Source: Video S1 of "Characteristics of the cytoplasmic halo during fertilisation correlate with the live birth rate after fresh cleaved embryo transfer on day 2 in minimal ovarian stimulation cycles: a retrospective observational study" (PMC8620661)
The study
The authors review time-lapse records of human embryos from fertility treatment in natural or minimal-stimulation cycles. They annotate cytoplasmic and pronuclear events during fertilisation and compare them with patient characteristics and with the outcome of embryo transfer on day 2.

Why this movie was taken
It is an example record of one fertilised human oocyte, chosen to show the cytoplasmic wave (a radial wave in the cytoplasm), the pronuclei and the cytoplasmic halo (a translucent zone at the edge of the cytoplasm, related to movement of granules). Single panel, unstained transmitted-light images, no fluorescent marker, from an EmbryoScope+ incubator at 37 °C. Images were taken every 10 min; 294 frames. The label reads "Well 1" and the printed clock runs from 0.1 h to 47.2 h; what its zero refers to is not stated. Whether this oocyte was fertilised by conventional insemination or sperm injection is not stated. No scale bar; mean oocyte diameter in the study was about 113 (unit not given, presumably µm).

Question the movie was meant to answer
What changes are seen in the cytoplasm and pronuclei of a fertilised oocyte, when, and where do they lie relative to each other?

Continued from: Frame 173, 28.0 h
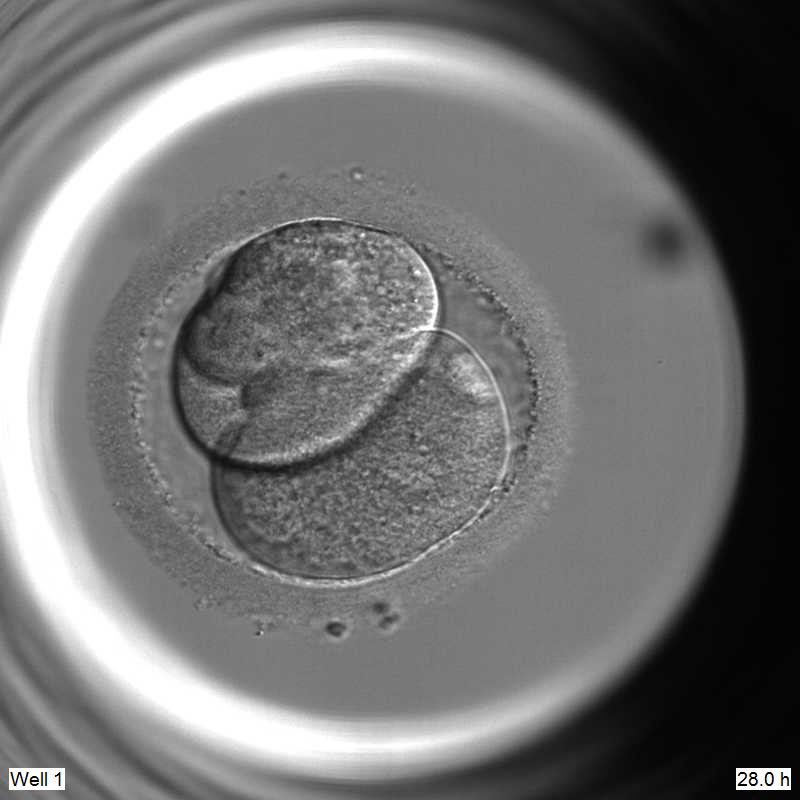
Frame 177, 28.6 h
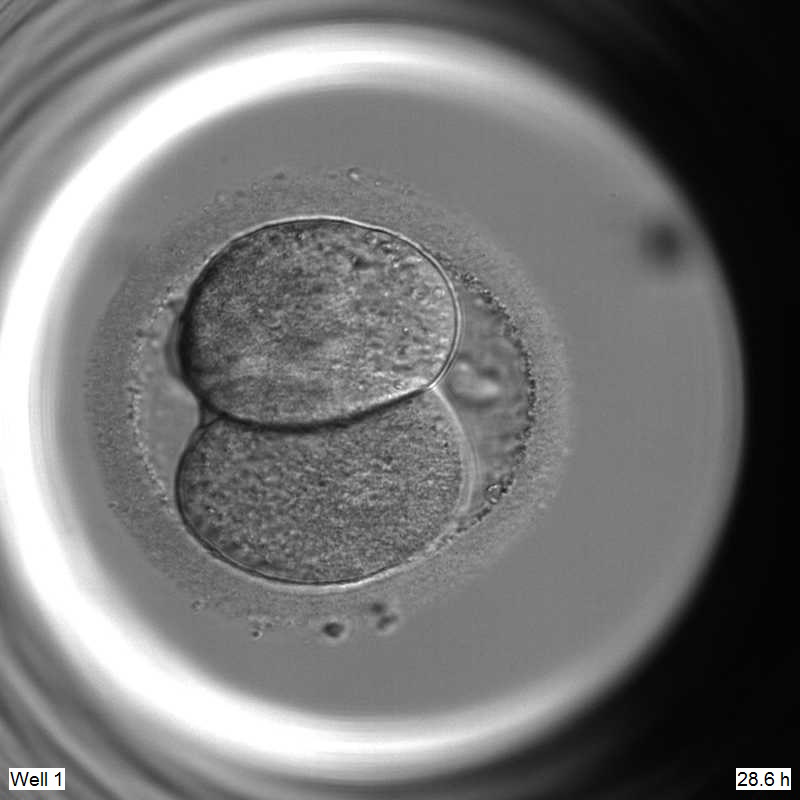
The embryo has settled into a clear two-cell arrangement, as the blastomeres roll out from over each other until they lie side by side. Most of this happens between 28.2 and 28.5 h: the overlap shrinks, the curved internal border goes with it, and one contact line remains by 28.6 h. That border was therefore probably the partner's edge or a fold, and direct cleavage to three cells is no longer supported. Cortical relaxation and crowding within the zona probably drive the rolling, with cadherin adhesion perhaps stabilising contact. Fine membrane strands span one cleft, perhaps retraction fibres.

As the lower blastomere withdraws, the bright patch stays nearly in place and becomes a lobed body in the perivitelline space. It was thus probably a polar body or fragment seen through the cell, not organelle-poor cortex as I suggested; the earlier long-lived patch may have been similar.

Refractile inclusions are more conspicuous in the other blastomere, suggesting unequal inheritance, though focus may contribute. No nucleus is resolved in either cell.

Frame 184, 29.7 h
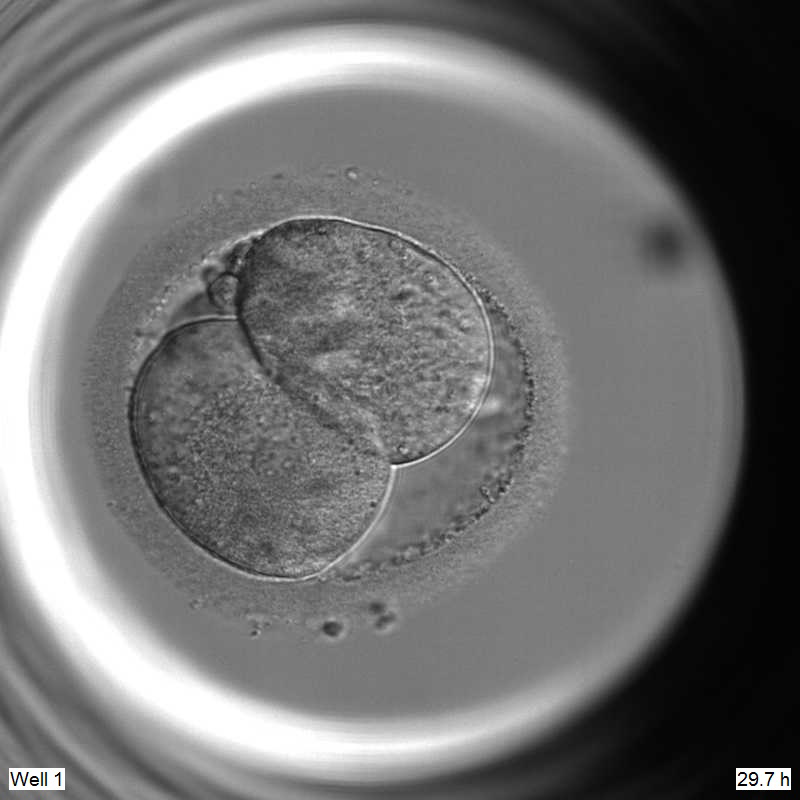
The two-cell embryo turns as a unit inside the stationary zona: the blastomeres' contact line swings by about 45–50°, mostly after 28.9 h, so their side-by-side position at 28.6 h was not yet settled. Residual cortical tension and the best fit of two rounded cells probably drive this turn. The broad contact persists, now appearing as an oblique band, probably because the interface has tilted relative to the optical axis.

Small rounded bodies on one flank become clearer and move around with the pair, suggesting membrane fragments or polar-body remnants attached to the cells. The lobed body across the perivitelline space stays nearly in place and is partly covered by the advancing blastomere, so it is not moving with the cells. The membrane strands in the cleft are gone by 29.3 h, consistent with retraction or release.

In the lower blastomere, granules increasingly occupy the interior, leaving a smoother flank near the cleft. Interphase microtubules may be gathering organelles again, although the changed viewing angle contributes. At 29.7 h a pale, rounded, speckled area lies within that granular interior, most likely a re-formed nucleus with nucleolar precursors, so this cell is back in interphase; no nucleus is resolved in its partner.

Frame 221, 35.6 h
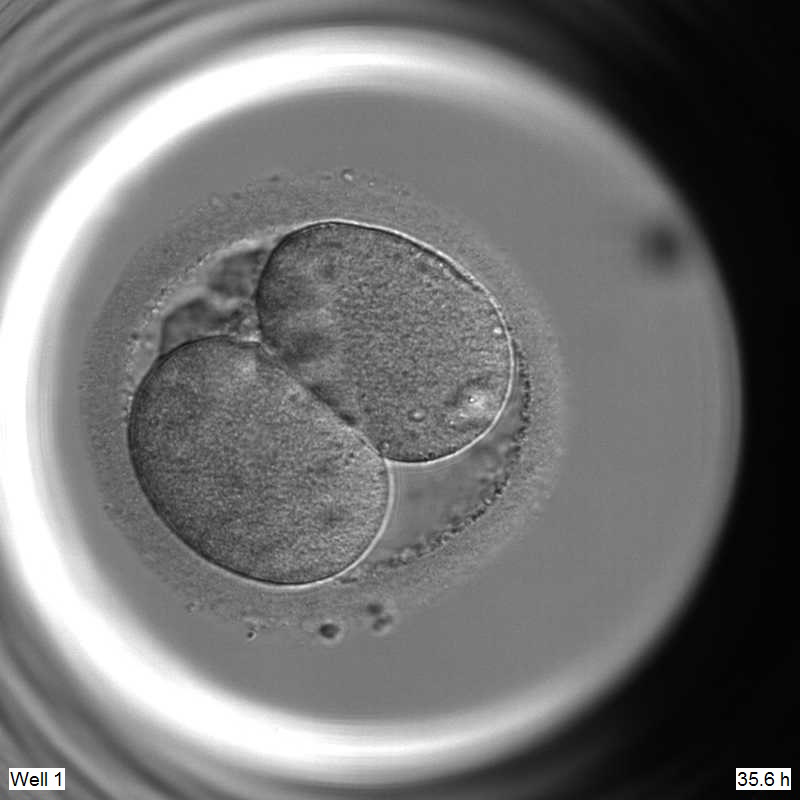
Both blastomeres pass through the visible nuclear phase of their second cell cycle and enter mitosis almost together. The lower cell holds a rounded, granule-poor nucleus dotted with probable nucleolar precursors until 34.8 h. Its partner's nucleus emerges at about 31.6 h and is clear from 32.7 to 34.0 h. Both fade at 34.8–35.0 h and are gone by 35.1 h, about nine and a half hours after first cleavage, and no furrow has formed by 35.6 h. Both vanish within about 20 minutes while granules and cell margins stay equally sharp, so near-synchronous envelope breakdown is much likelier than two nuclei drifting out of focus.

The lower cell's organelle-poor cortex is broadest around 30.2–31.2 h, then refills by about 32.7 h while its nucleus is still visible. This resembles the zygote's halo, but refilling comes two hours before nuclear loss, so spindle assembly cannot explain it; microtubule remodelling or cytoplasmic flow might.

The blastomeres settle against one sharper contact line, and larger fragments or polar-body remnants become visible beside the cleft.

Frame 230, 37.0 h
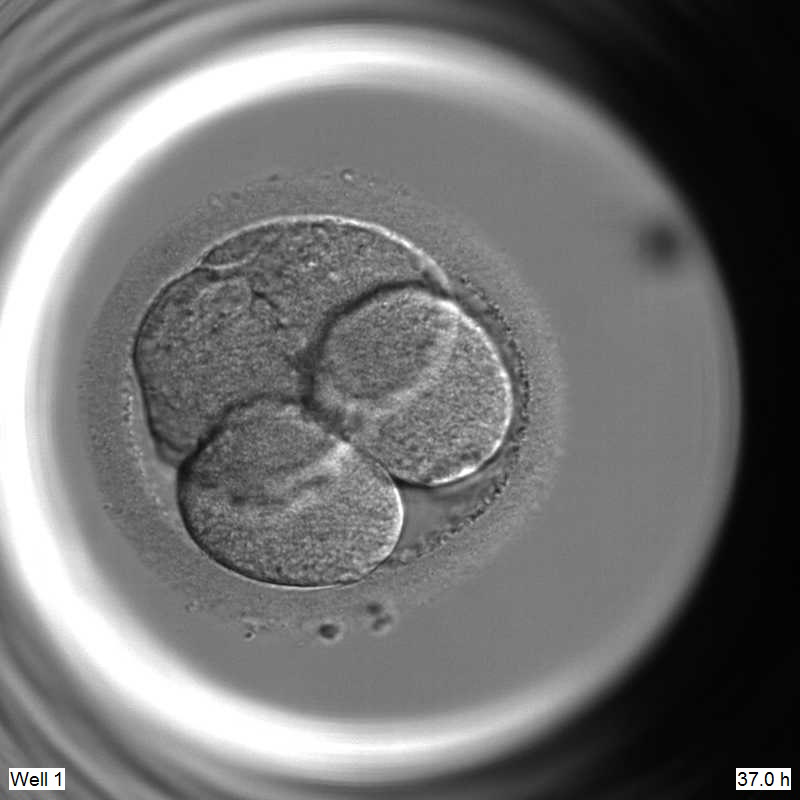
Both blastomeres complete, or nearly complete, their second cleavage almost together, about 11 hours after the first and just under two hours after their nuclei vanished at 35.0 h, which confirms that loss as envelope breakdown. Until 36.5 h they keep smooth outlines, presumably while spindles assemble and align chromosomes. At 36.7 h one cell shows a bright notch in its margin beside the shared contact, probably an early furrow, while the other is still smooth; by 36.9 h both have divided, so most furrowing takes only about ten minutes. Synchrony suggests that the sisters' cell-cycle clocks were still closely matched.

Two rounded daughters are distinct, and two more probably lie beyond them, filling the perivitelline pocket that held fragments or polar-body remnants, which are now hidden or displaced. The arc inside one rounded daughter is probably the edge of an overlapping neighbour. The border between the other two is thin and crinkled, so four complete cells are likely but unproven.

By 37.0 h these two cells show creased, angular margins, and a fold or overlap crosses the lower daughter. This resembles the cortical remodelling after first cleavage. No nuclei are visible.

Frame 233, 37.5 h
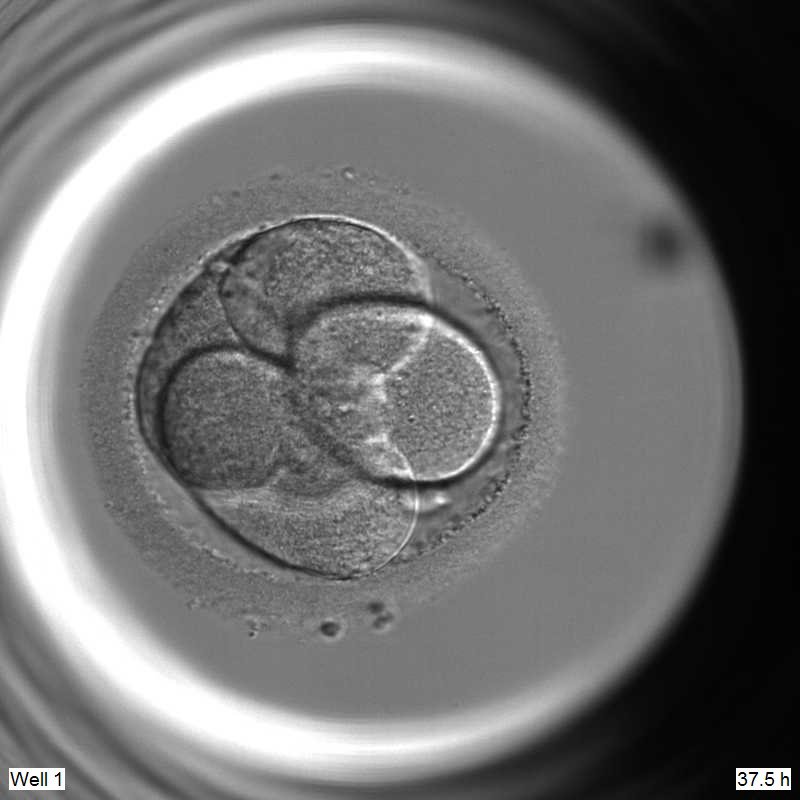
The embryo is sorting into a compact four-cell packing, which strengthens my tentative count of four. The thin, crinkled border between the two far daughters becomes a smooth curve, and one of them rounds into a distinct cell by 37.5 h, drawing back from the zona. Their angular margins relax, probably because cortical actomyosin tension falls and folded membrane is taken up. Remodelling is not over elsewhere: angular creases now show within the outline of a nearer daughter, where cells overlap.

The two nearer daughters converge and increasingly overlap each other and the cells beyond. Most of this occurs from 37.2 to 37.5 h, when the lower one slides across its far neighbour. Its outline seems stretched, although superimposed cells make its true edge hard to trace. Crowding in the zona and adhesion probably favour this roughly tetrahedral arrangement, common in human four-cell embryos.

A refractile body, probably a fragment or polar-body remnant, becomes exposed in the cleft. No nuclei have visibly re-formed.

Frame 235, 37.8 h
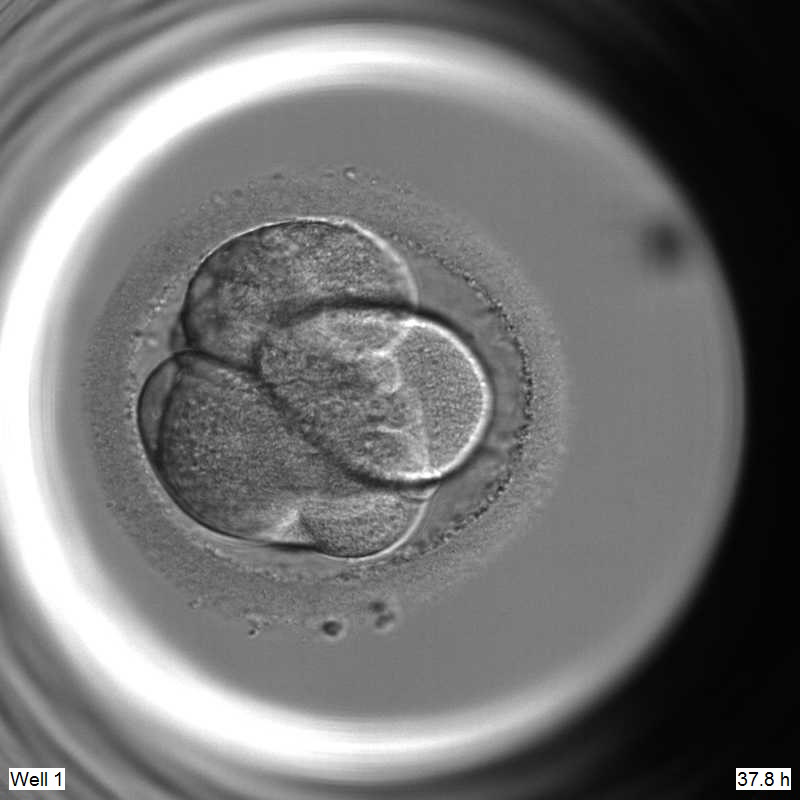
The four-cell embryo is still repacking: the daughters slide past one another, and their junctions deepen into distinct clefts. The cell portion that lay under the zona behind two neighbours shrinks to a small wedge by 37.7 h and a thin rim by 37.8 h, while the cells on either side spread toward the place it leaves and fluid-filled perivitelline space opens there. One lower daughter broadens as its neighbour becomes more covered and leaves the zona, with a new notch between them. The daughter overlying the others moves inward, increasing its overlap.

Relaxing cortical tension and adhesion, probably E-cadherin-based, would favour this tighter, roughly tetrahedral packing. It is not compaction, which in human embryos normally comes later, as the outlines stay rounded. A thin line bridging the new notch may be stretched membrane.

The refractile body in the cleft appears as a rounded vesicle at 37.7 h and is then largely hidden, so it probably remains wedged between cells. Granule-poor patches in one daughter show no envelope, so nuclear re-formation is not established.

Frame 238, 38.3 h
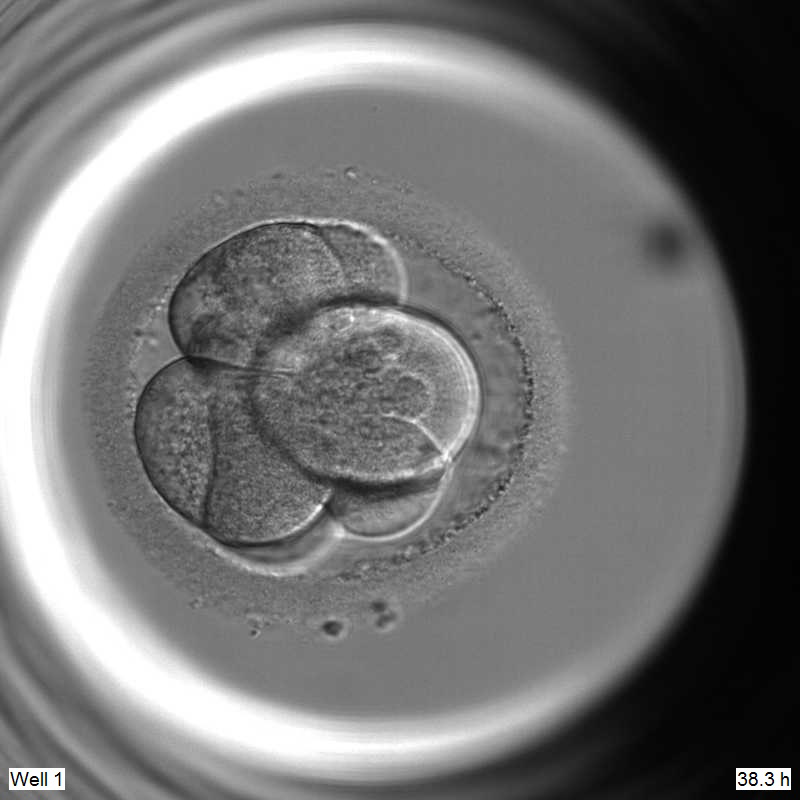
The embryo keeps repacking, and its blastomeres round up further. The overlying daughter changes from an elongated, angular outline to a smoother, nearly round one by 38.3 h, while the notch between its two lower neighbours deepens. Falling cortical tension gradients and a return to even surface tension after cytokinesis would round the cells this way.

The narrow lens on the outer side of one lower daughter widens steadily, and from 38.0 h a pale crescent also emerges beneath that daughter, so it is probably sliding over a cell that lies deeper. A curved border appears in the upper daughter only at 38.3 h, suggesting that overlap is changing there too. These added outlines make my count of four less certain: they could be edges of superimposed cells, but a large fragment or extra cell is not excluded.

Under the overlying daughter, a bright branching line becomes continuous to its margin, probably a narrow cleft between deeper cells, next to a small rounded outline that may be the wedged vesicle. No nucleus is resolved.

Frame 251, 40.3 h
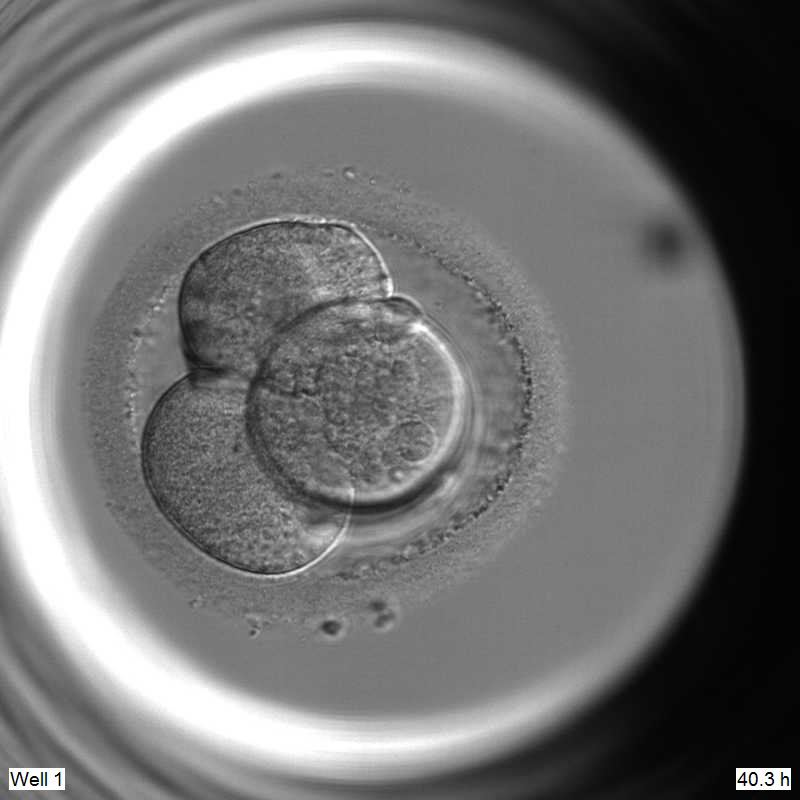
The four-cell embryo finishes most of its repacking and settles into a stable arrangement. Between 38.3 and 39.4 h the overlying daughter turns from oval to nearly round, the lower one resolves into a single smooth outline as its internal border fades, and the wedge beside it slips from view. Little moves after 39.7 h. Falling cortical tension after cytokinesis, balanced against adhesion and zona confinement, probably brings the cells to this rest.

Three blastomeres are distinct; blurred arcs beyond the overlying one probably mark a fourth, deeper cell, fitting a tetrahedral packing. The extra outlines at 38.3 h were therefore probably overlap edges, making an additional cell less likely.

As the bright cleft line disappears, a round body becomes clear there by 38.9 h and stays, probably the wedged vesicle or a polar body, although a nucleus is not excluded. A small cap emerges between the upper and overlying daughters by 39.7 h, perhaps a fragment or a deeper cell's edge. Coarse inclusions remain concentrated in the overlying daughter's area, supporting unequal inheritance.

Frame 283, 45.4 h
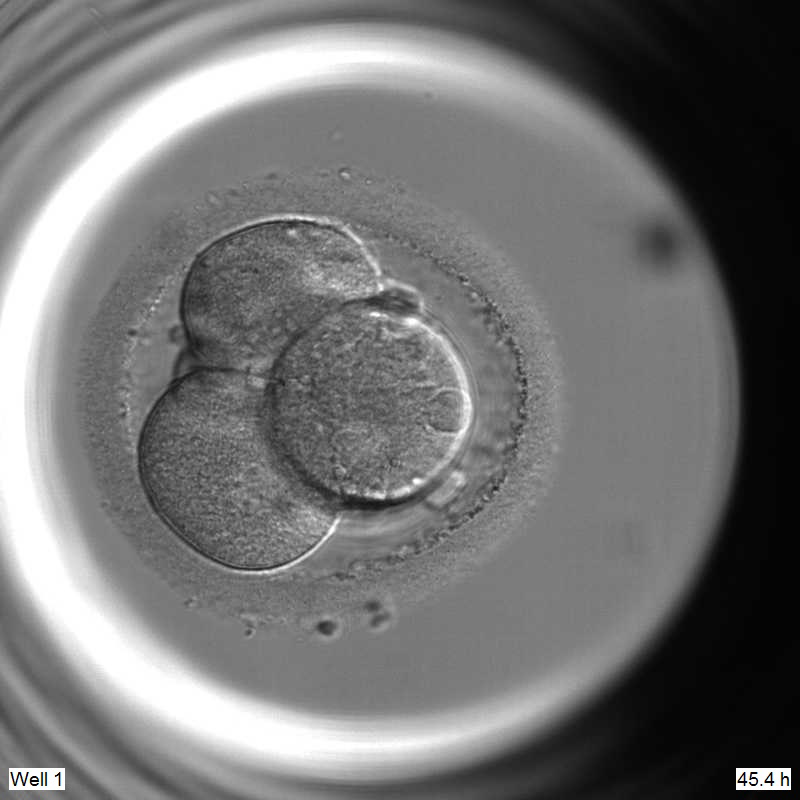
The four-cell embryo stays in interphase of its third cell cycle, with no furrow about eight hours after second cleavage, while its cytoplasm reorganises. In the lower daughter, a pale rounded area with a few dark specks becomes recognisable beside the overlying cell from about 43.0 h and persists, probably its nucleus with nucleolar precursors. In the overlying daughter, coarse inclusions crowd the centre until about 42.1 h, then give way to finer granules and remain mainly near the margin. A pale oval appears among the fine granules by 42.9 h and persists; it may be a nucleus displacing organelles, although no clear envelope is resolved. Microtubule-based transport could produce this sorting, but a focal shift may contribute.

The smaller round body moves from inside the overlying daughter's outline to its outer margin, touching it by 45.4 h. Its size and off-centre position fit a vacuole or superimposed polar body better than a nucleus.

The overlying daughter also shifts outward, reducing its overlap with the lower one. The small cap beside it becomes more prominent, and small bodies emerge in the opposite cleft and, by 44.6 h, beyond its lower flank, probably fragments exposed by slow rearrangement. My 40.3 h view of rest therefore holds only approximately.

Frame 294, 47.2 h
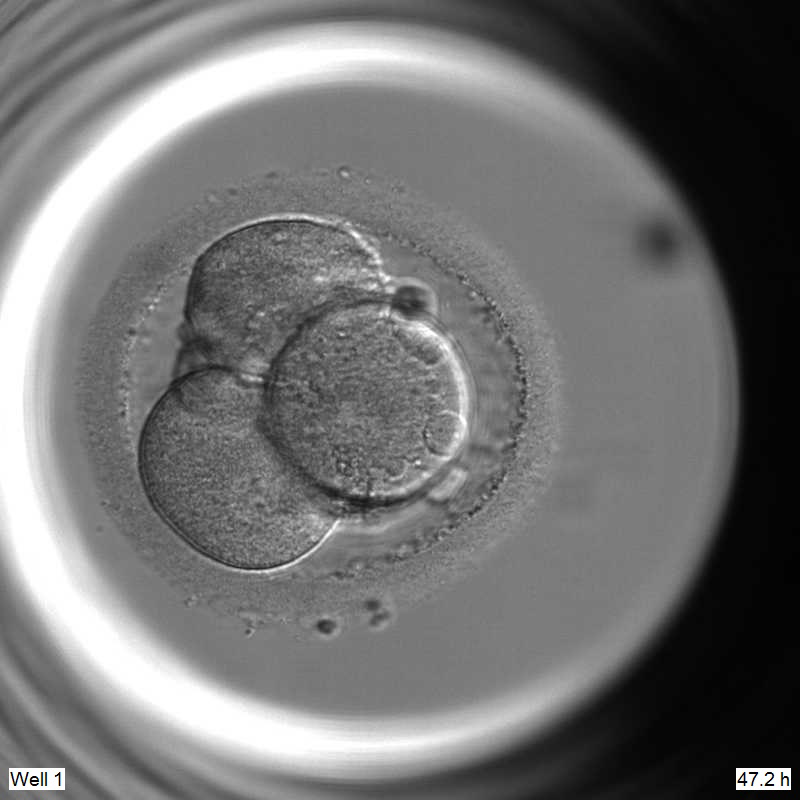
The embryo ends the record still in its third interphase: no blastomere furrows some ten hours after second cleavage, which is ordinary for a human four-cell embryo near the day-2 transfer stage. The lower daughter's pale, speckled area, probably its nucleus, is still traceable at 46–47 h, which fits interphase. Three cells are distinct; the fourth is still inferred from arrangement and the earlier divisions.

In the overlying daughter, a granule-poor outer rim becomes scalloped by about 46.4 h, with small rounded pockets along it by 47.2 h. Organelles may be withdrawing locally from the cortex, or vacuoles or membrane folds may be displacing them; a slight focal change could add to the effect. The round body there becomes a nearly closed circle just inside the margin, favouring a vacuole or superimposed vesicle. The pale oval I suggested might be a nucleus becomes indistinct, so it remains unproven; without a furrow, its fading is not evidence of mitosis.

The cap beside this daughter rounds into a compact body, so it is more probably a fragment or polar body than a deeper cell's edge. The upper cell shifts slightly, but the overall packing holds.

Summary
After sperm activation, a human egg completes meiosis and builds two pronuclei; microtubules and motors then probably position them and redistribute organelles before mitosis. This egg shrank about 6% in diameter by 2.6 h; second polar body extrusion was never identified. A cytoplasmic wave spread from the cortex far from the polar bodies at about 3.9 h to the egg centre by 5.1 h, pushing inclusions ahead of it. A first pronucleus appeared behind it at 6.2–6.4 h and a second by 6.9 h; both moved outward to that far cortex by about 8 h. They enlarged, moved inward mostly after 10.8 h, and turned about 20° by 20.7 h, while granules left part of the cortex as a halo. Both pronuclei had disappeared by 23.2 h, marking entry into mitosis. The zygote divided between 25.5 and 25.9 h. Its daughters creased, rolled and turned within the zona, and their nuclei vanished together at about 35.0 h. They divided nearly together between 36.5 and 36.9 h, giving probably four cells. These repacked until about 40 h and had not divided by 47.2 h; three remained distinct, with the fourth inferred.

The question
The movie answers this well for one egg. The wave is visible as a front of reduced fine granularity with an arc of inclusions ahead of it, moving from the far cortex toward the polar-body side from 3.9 h and fading after about 6 h. The pronuclei appear in its wake, about a third of the way from centre to cortex, move out to the cortex where it began, and later return, with the inner one near the egg centre by 14.8 h. The halo lies on the opposite, polar-body side and adjacent flank: it begins at 10–11 h as the pair leaves the cortex, is clearest at 16–18 h, thins from about 19 h, and its last remnant goes at about 22.8 h as the pronuclei fade. One focal plane limits positions, parental identity of the pronuclei is unknown, and one embryo cannot establish links with outcome.

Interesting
First, the pronuclei travel about 20 µm outward before they centre, ending at the cortex where the wave began. A sperm aster anchored near that cortex could explain both, as rhesus zygotes suggest (PMC6814755). The movement is clear; the aster is a guess. Live microtubule imaging with a sperm-centrosome marker in donated zygotes would test it.

Second, a two-cell blastomere develops a halo-like cortex around 30.2–31.2 h, which refills by about 32.7 h with its nucleus still visible. Organelle withdrawal may recur each cycle, yet reverse without spindle assembly. Confidence is moderate, since cell rotation changes the view. Live mitochondrial and microtubule imaging, with brief nocodazole treatment, would test it.

Third, coarse inclusions look concentrated in one two-cell blastomere (28.6 h) and later in one daughter's area (40.3 h), suggesting unequal inheritance. Confidence is low because focus differs. Z-stacks with lipid and mitochondrial dyes, tracked by lineage, would test it.

